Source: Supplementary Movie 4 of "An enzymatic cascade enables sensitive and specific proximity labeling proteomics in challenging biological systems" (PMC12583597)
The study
The authors work on APEX2, a peroxidase that tags nearby proteins when given hydrogen peroxide (H2O2) and a substrate. They target it to the primary cilium and compare adding H2O2 from outside with making it locally using a second enzyme, D-amino acid oxidase (DAAO).

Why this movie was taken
To see where peroxidases are active in living cells during labeling. The cells are serum-starved mouse IMCD3 kidney cells stably expressing cilia-targeted APEX2 (GFP-tagged) and DAAO. Amplex UltraRed (AmUR, 50 µM) is a peroxidase substrate that becomes fluorescent resorufin when oxidised. AmUR and H2O2 (10 mM in the movie legend; 1 mM in the related figure) are added when indicated. Confocal imaging. Labelled stills before and after addition show cilia-APEX2 (GFP, left) and resorufin (right), each with a full field below and an enlargement of the dashed box above; the time lapse between them shows resorufin only. Scale bar 10 µm in the stills. The frame interval is not clearly stated for this movie (recorded as fast as possible). Fades between sections are video editing.

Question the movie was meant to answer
After AmUR and H2O2 are added, where does resorufin signal appear, and how does it change over time?

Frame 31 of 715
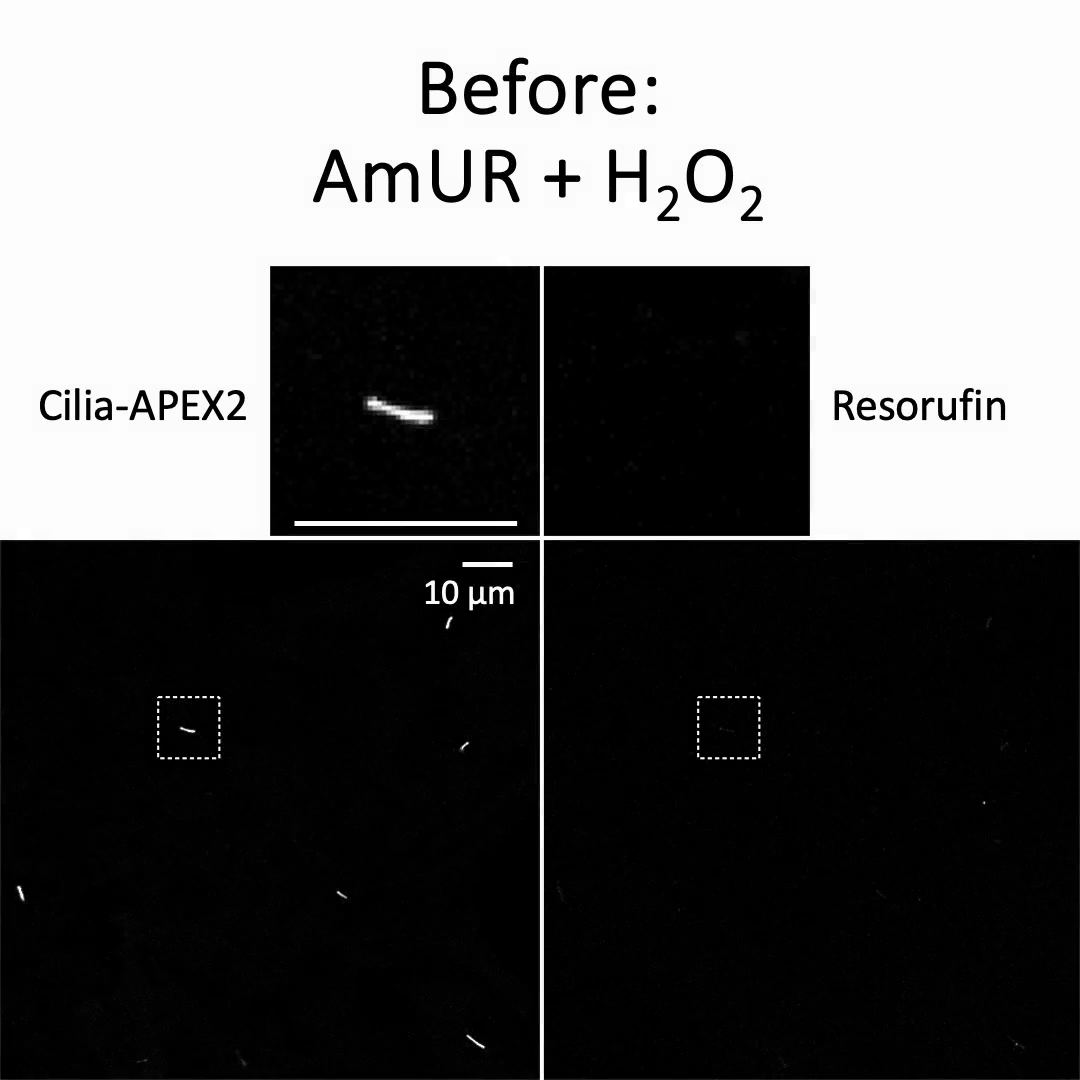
Serum-starved IMCD3 kidney cells have left the cell cycle and each can grow a primary cilium, a single microtubule-based antenna whose membrane is continuous with the plasma membrane but whose protein content is kept distinct by a gate at its base. These cells concentrate GFP-tagged APEX2 there: the enzyme marks separate short rods, about 3 µm long in the enlarged example, with almost no GFP signal from the cell bodies around them. DAAO is also expressed, but it makes H2O2 only when supplied with a D-amino acid, so here the oxidant will come from outside.

APEX2 is a heme peroxidase. H2O2 oxidises its heme, and the activated enzyme then takes electrons from a substrate, here AmUR, turning it into fluorescent resorufin. The test is whether resorufin appears only where APEX2 sits, or also where endogenous peroxidases act or the product diffuses.

At present the enzyme is in place but has neither substrate nor added oxidant, and the resorufin channel is nearly dark. The barely visible traces at some cilia match the GFP rods and are probably GFP bleed-through, since no AmUR is present to oxidise. This sets the baseline for any later rise.

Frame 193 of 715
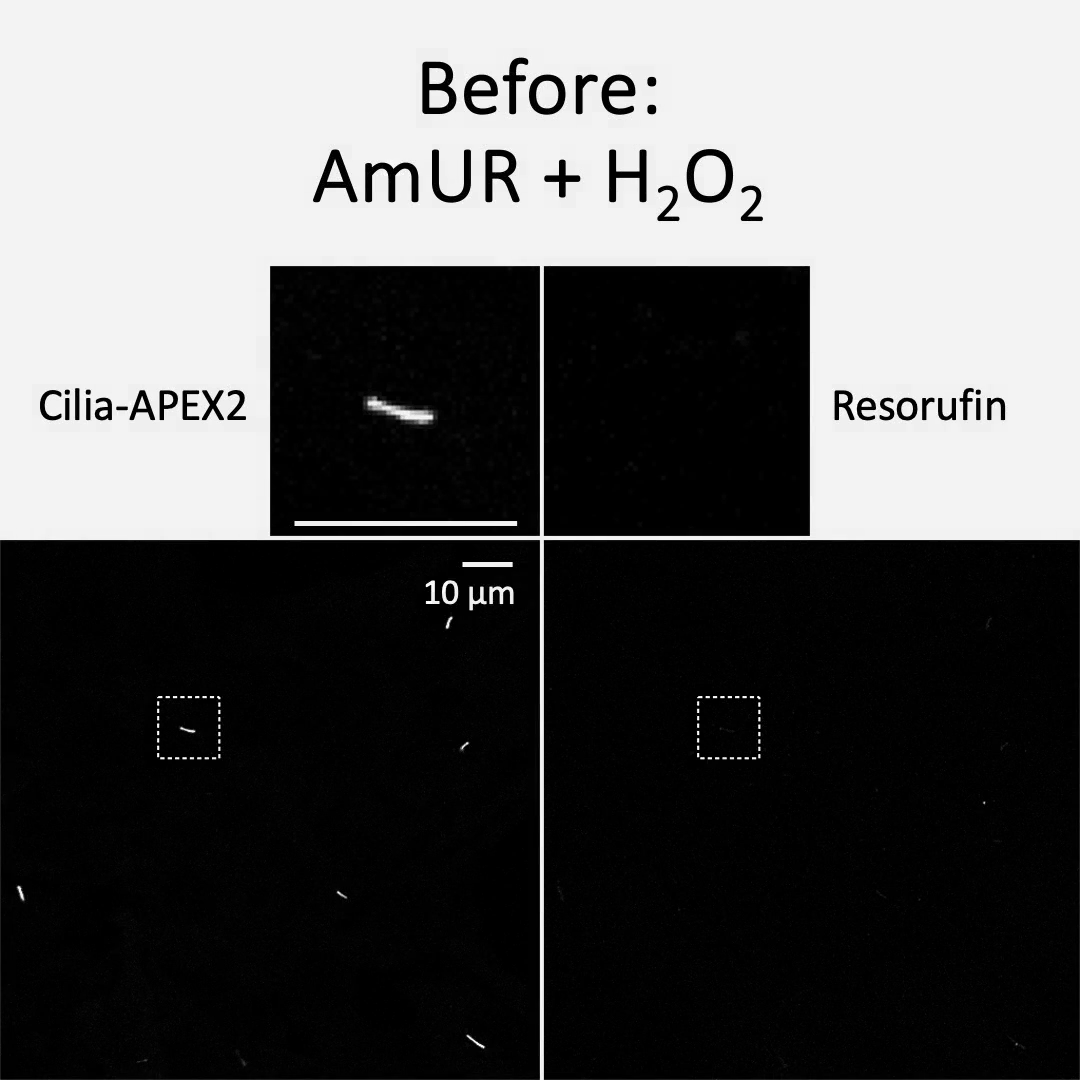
The cells show no new peroxidase activity here: cilia-APEX2 stays confined to the same rods and the resorufin channel stays nearly dark. This is a labelled still held on screen, now starting to fade out, so its constancy cannot tell us whether the enzyme, the cilia or the background were stable over time. It only fixes the starting state before AmUR and H2O2.

One detail refines that baseline. Besides the faint rod-shaped traces, the resorufin channel contains a small bright point with no GFP-marked cilium at the matching place. Without AmUR it cannot be resorufin, so it is probably autofluorescence, perhaps from a lysosome or a particle on the cells. Peroxidase activity outside cilia would therefore have to appear as signal that rises after addition, not merely as an isolated spot.

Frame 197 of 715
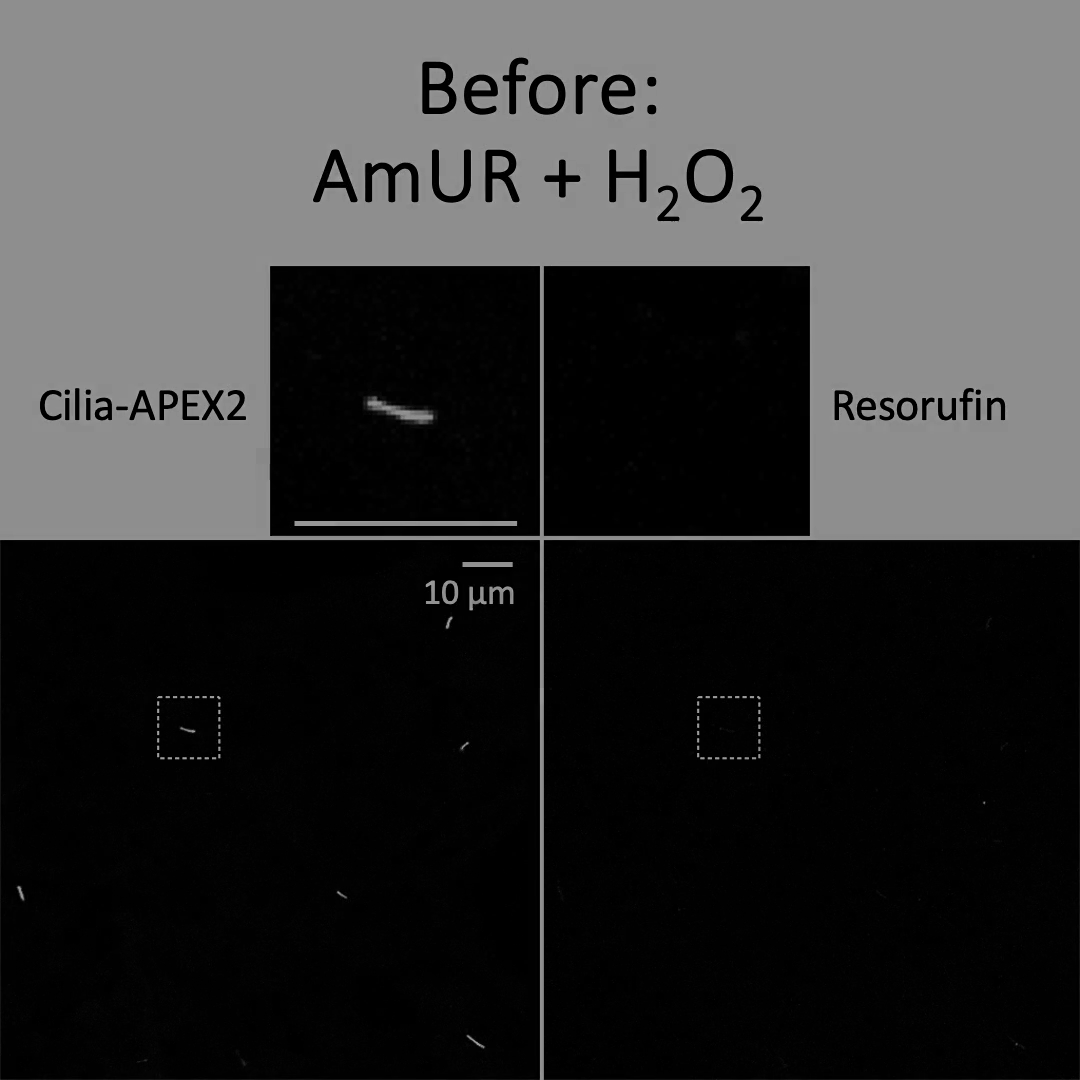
The cells and their cilia did nothing new over this interval: the same pre-addition still is fading out, and cilia-APEX2 dims in step with the scale bars and background. The weaker GFP signal therefore does not mean that APEX2 is leaving the cilia, being degraded or bleaching. Each rod keeps its place and shape, and no resorufin signal rises, as expected for a peroxidase that still lacks both AmUR and added H2O2.

The earlier bleed-through reading needs some caution. The boxed cilium leaves a faint trace in the full resorufin field but no clear rod in the enlargement, perhaps because the two are displayed at different contrast. The trace is too weak to measure, so only a clear rise above it after addition would count as APEX2 activity.

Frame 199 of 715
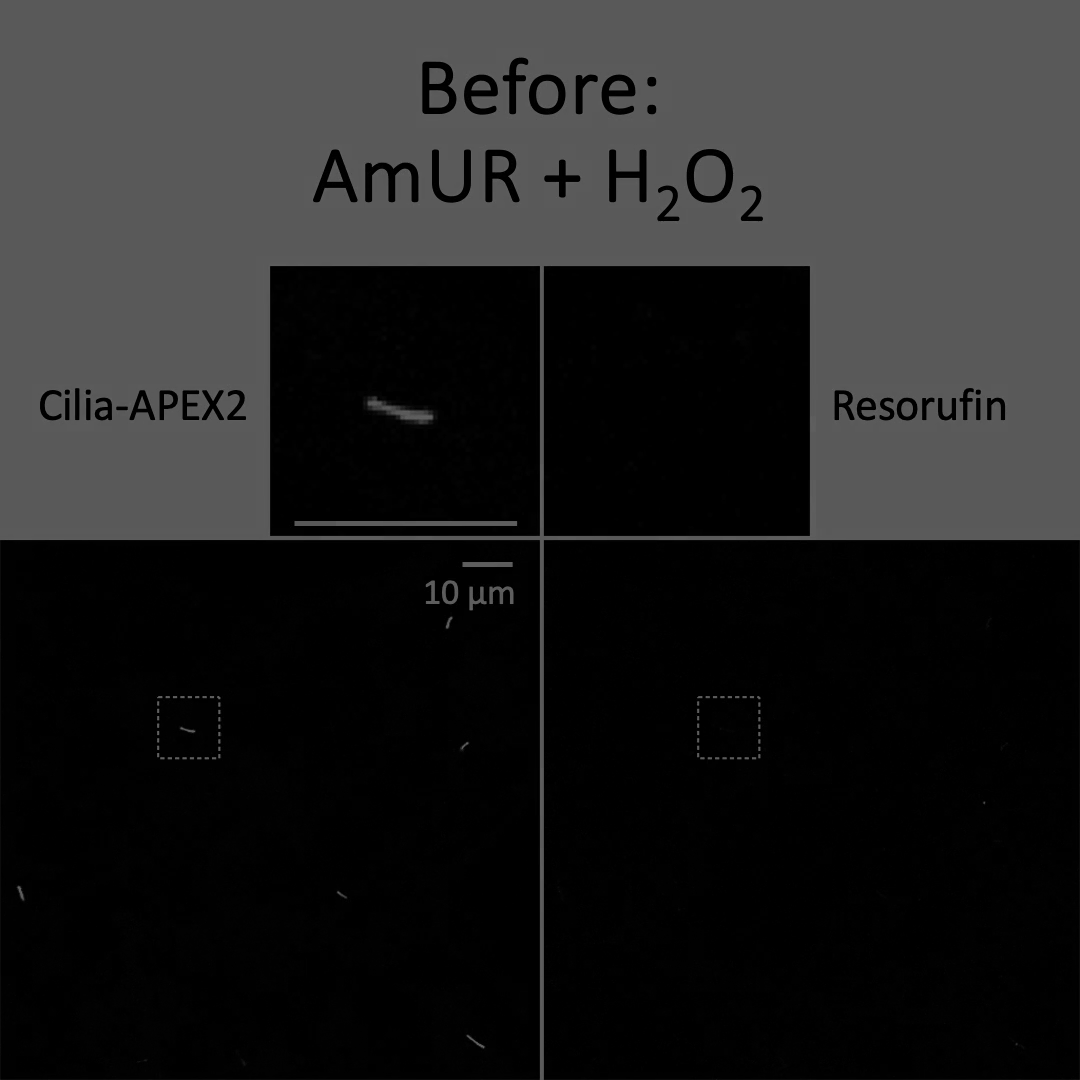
The cells show no biological change over this interval: the pre-addition still is simply fading further, and every cilium keeps its APEX2 rod in the same place and shape while the rods, scale bars and background dim together. The faint resorufin-channel traces and the isolated point sink toward black along with everything else, so their loss says nothing about bleed-through, autofluorescence or enzyme activity.

APEX2 therefore remains, as far as this movie shows, a localised enzyme that has not yet been given AmUR or added H2O2. The baseline stands as already described, and the first informative test of where peroxidases act will come from the resorufin images taken across the addition.

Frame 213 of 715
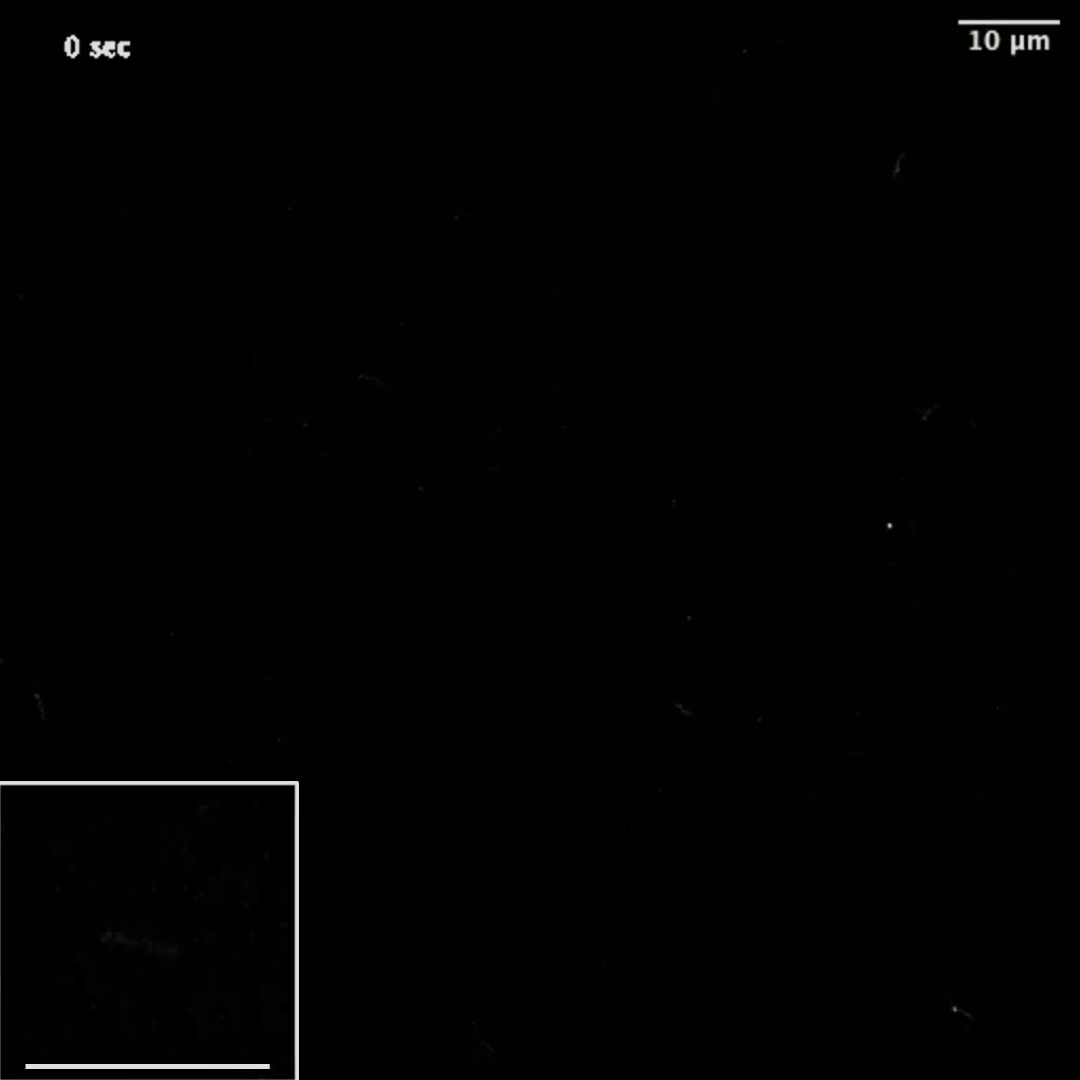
The cells enter the resorufin time lapse, at 0 sec, with no sign yet that peroxidases are turning over AmUR. Faint rods lie where cilia-APEX2 was mapped and the cell bodies stay nearly dark; everything brightens together with the scale bar as the section fades in, so this is not a rise in product.

The boxed cilium now shows a weak rod in its enlargement, which supports the earlier suggestion that display contrast hid it in the still. GFP bleed-through remains the likeliest source, because the rods match the GFP map. A trace of very early APEX2 product cannot be excluded, as no addition is marked here.

The isolated point persists at its original place, away from any GFP-marked cilium, and is brighter than the rods, so it probably belongs to autofluorescent material rather than to a peroxidase site. The cilia have kept their places and orientations between still and time lapse, so any later resorufin can be assigned to individual cilia.

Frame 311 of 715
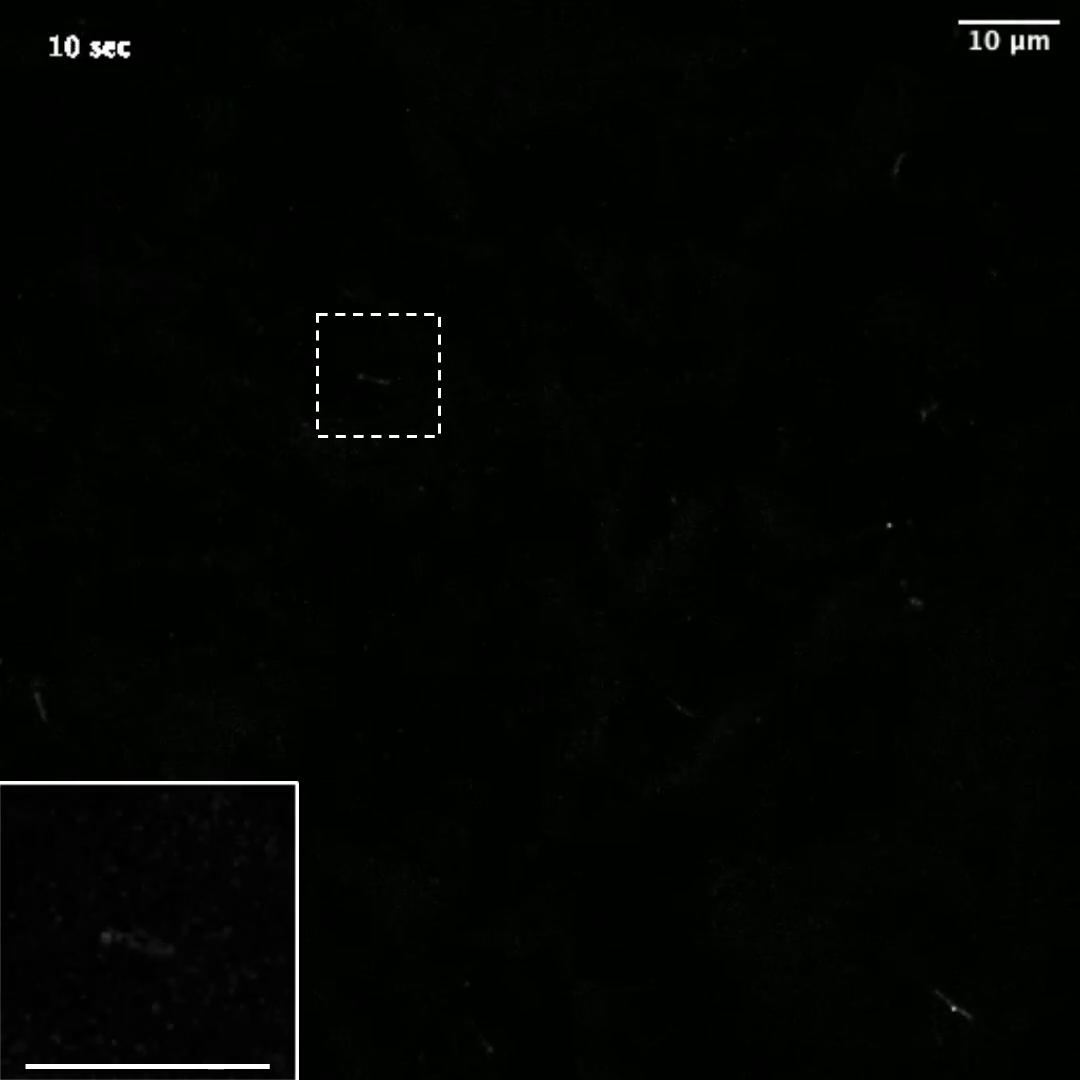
The cells now have substrate, and the first resorufin signal is probably appearing both at cilia and outside them. "Substrate addition" is marked at 0 sec; nothing clear has changed at 2 sec, but by 10 sec several cilia are brighter, and a faint patchy haze has emerged in areas that had been dark. The cilium near the lower right begins to gain at 8 to 9 sec and has about doubled by 10 sec. A small site below the isolated point has also brightened, while the point itself has not risen, which supports autofluorescence and argues against a change in display.

Cilia-APEX2 oxidising AmUR would explain the rods, since the dye must reach the cells before turnover begins. The haze could come from resorufin diffusing away, from endogenous peroxidases or other enzymes converting AmUR, or from resorufin already in the reagent. The label names only "substrate", but the movie legend says AmUR and H2O2 were added when indicated, so both probably arrived at this one marked step. A slight focus shift on addition could also brighten some cilia, so a sustained rise is needed.

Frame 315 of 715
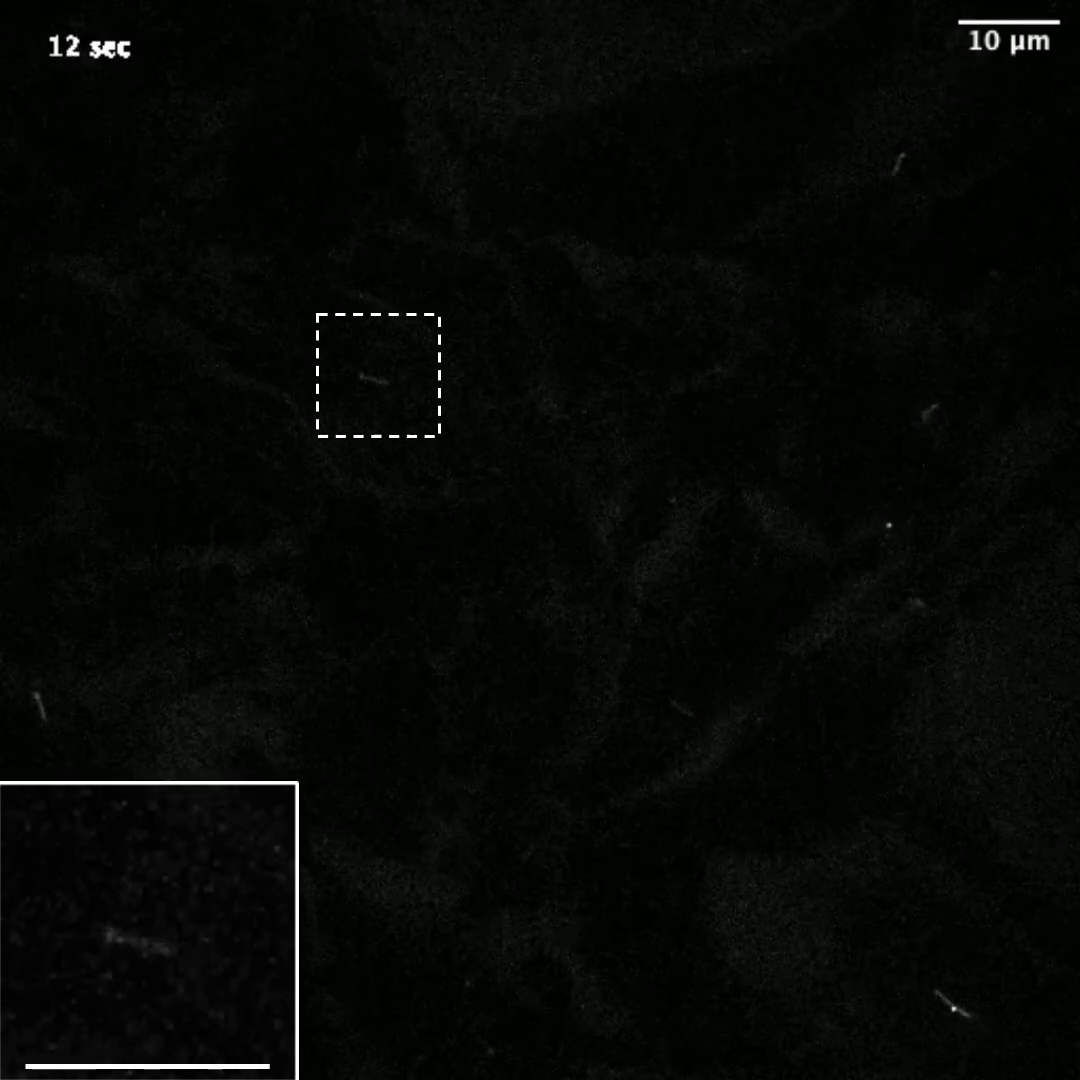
Resorufin is now rising both at cilia-APEX2 and in large continuous spaces around the cilia. Between 10 and 12 sec most GFP-marked cilia, including the boxed and lower-right ones, gain about half again or more in contrast over their surroundings; only the central one barely changes. The isolated point does not rise with them, so this is not a general change in display. GFP bleed-through has no reason to grow, which makes APEX2 turnover of AmUR the likelier cause. Some caution is needed, because signals this close to black can be lifted by a rising background.

At the same time the faint haze becomes smooth broad patches and bands a few micrometres wide that curve around darker, cell-sized areas. Video compression may have hidden some of it earlier, so the rise may be less abrupt than it looks. The broadest patches lie where the pre-addition GFP channel lacked even its faint cellular background. They are therefore probably gaps between cells, filled with dye-containing medium, and not cell bodies.

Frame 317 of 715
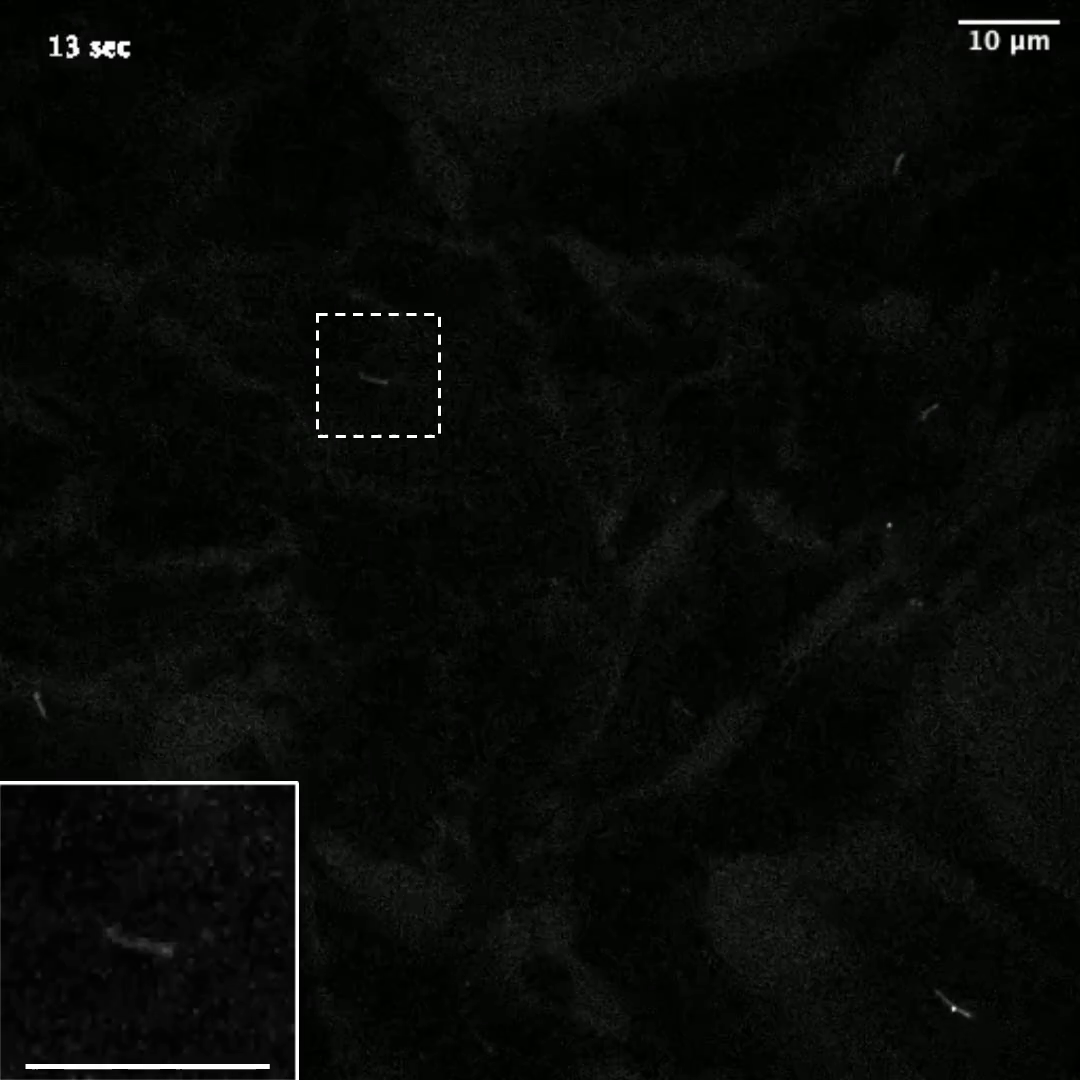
Resorufin keeps rising between 12 and 13 sec. The haze in the presumed medium-filled gaps gains about half again while keeping its broad patches and curved bands in the same places, so it is filling a fixed geometry and not spreading as a front. The cell-sized dark areas also lift slightly but remain much darker.

Most cilia gain too: the boxed, upper-right, right, far-left and lower-right rods each stand out a little more from their surroundings, while the central one is unchanged. The isolated point does not brighten. A rise at APEX2-bearing cilia that the point does not share fits continuing turnover better than steady GFP bleed-through, although one second adds little and the background is still close to black. The lower-right cilium keeps its bright spot partway along.

The boxed rod looks slightly smoother and more curved in its enlargement. A flexible cilium may bend a little in moving medium, but a change this small could be noise.

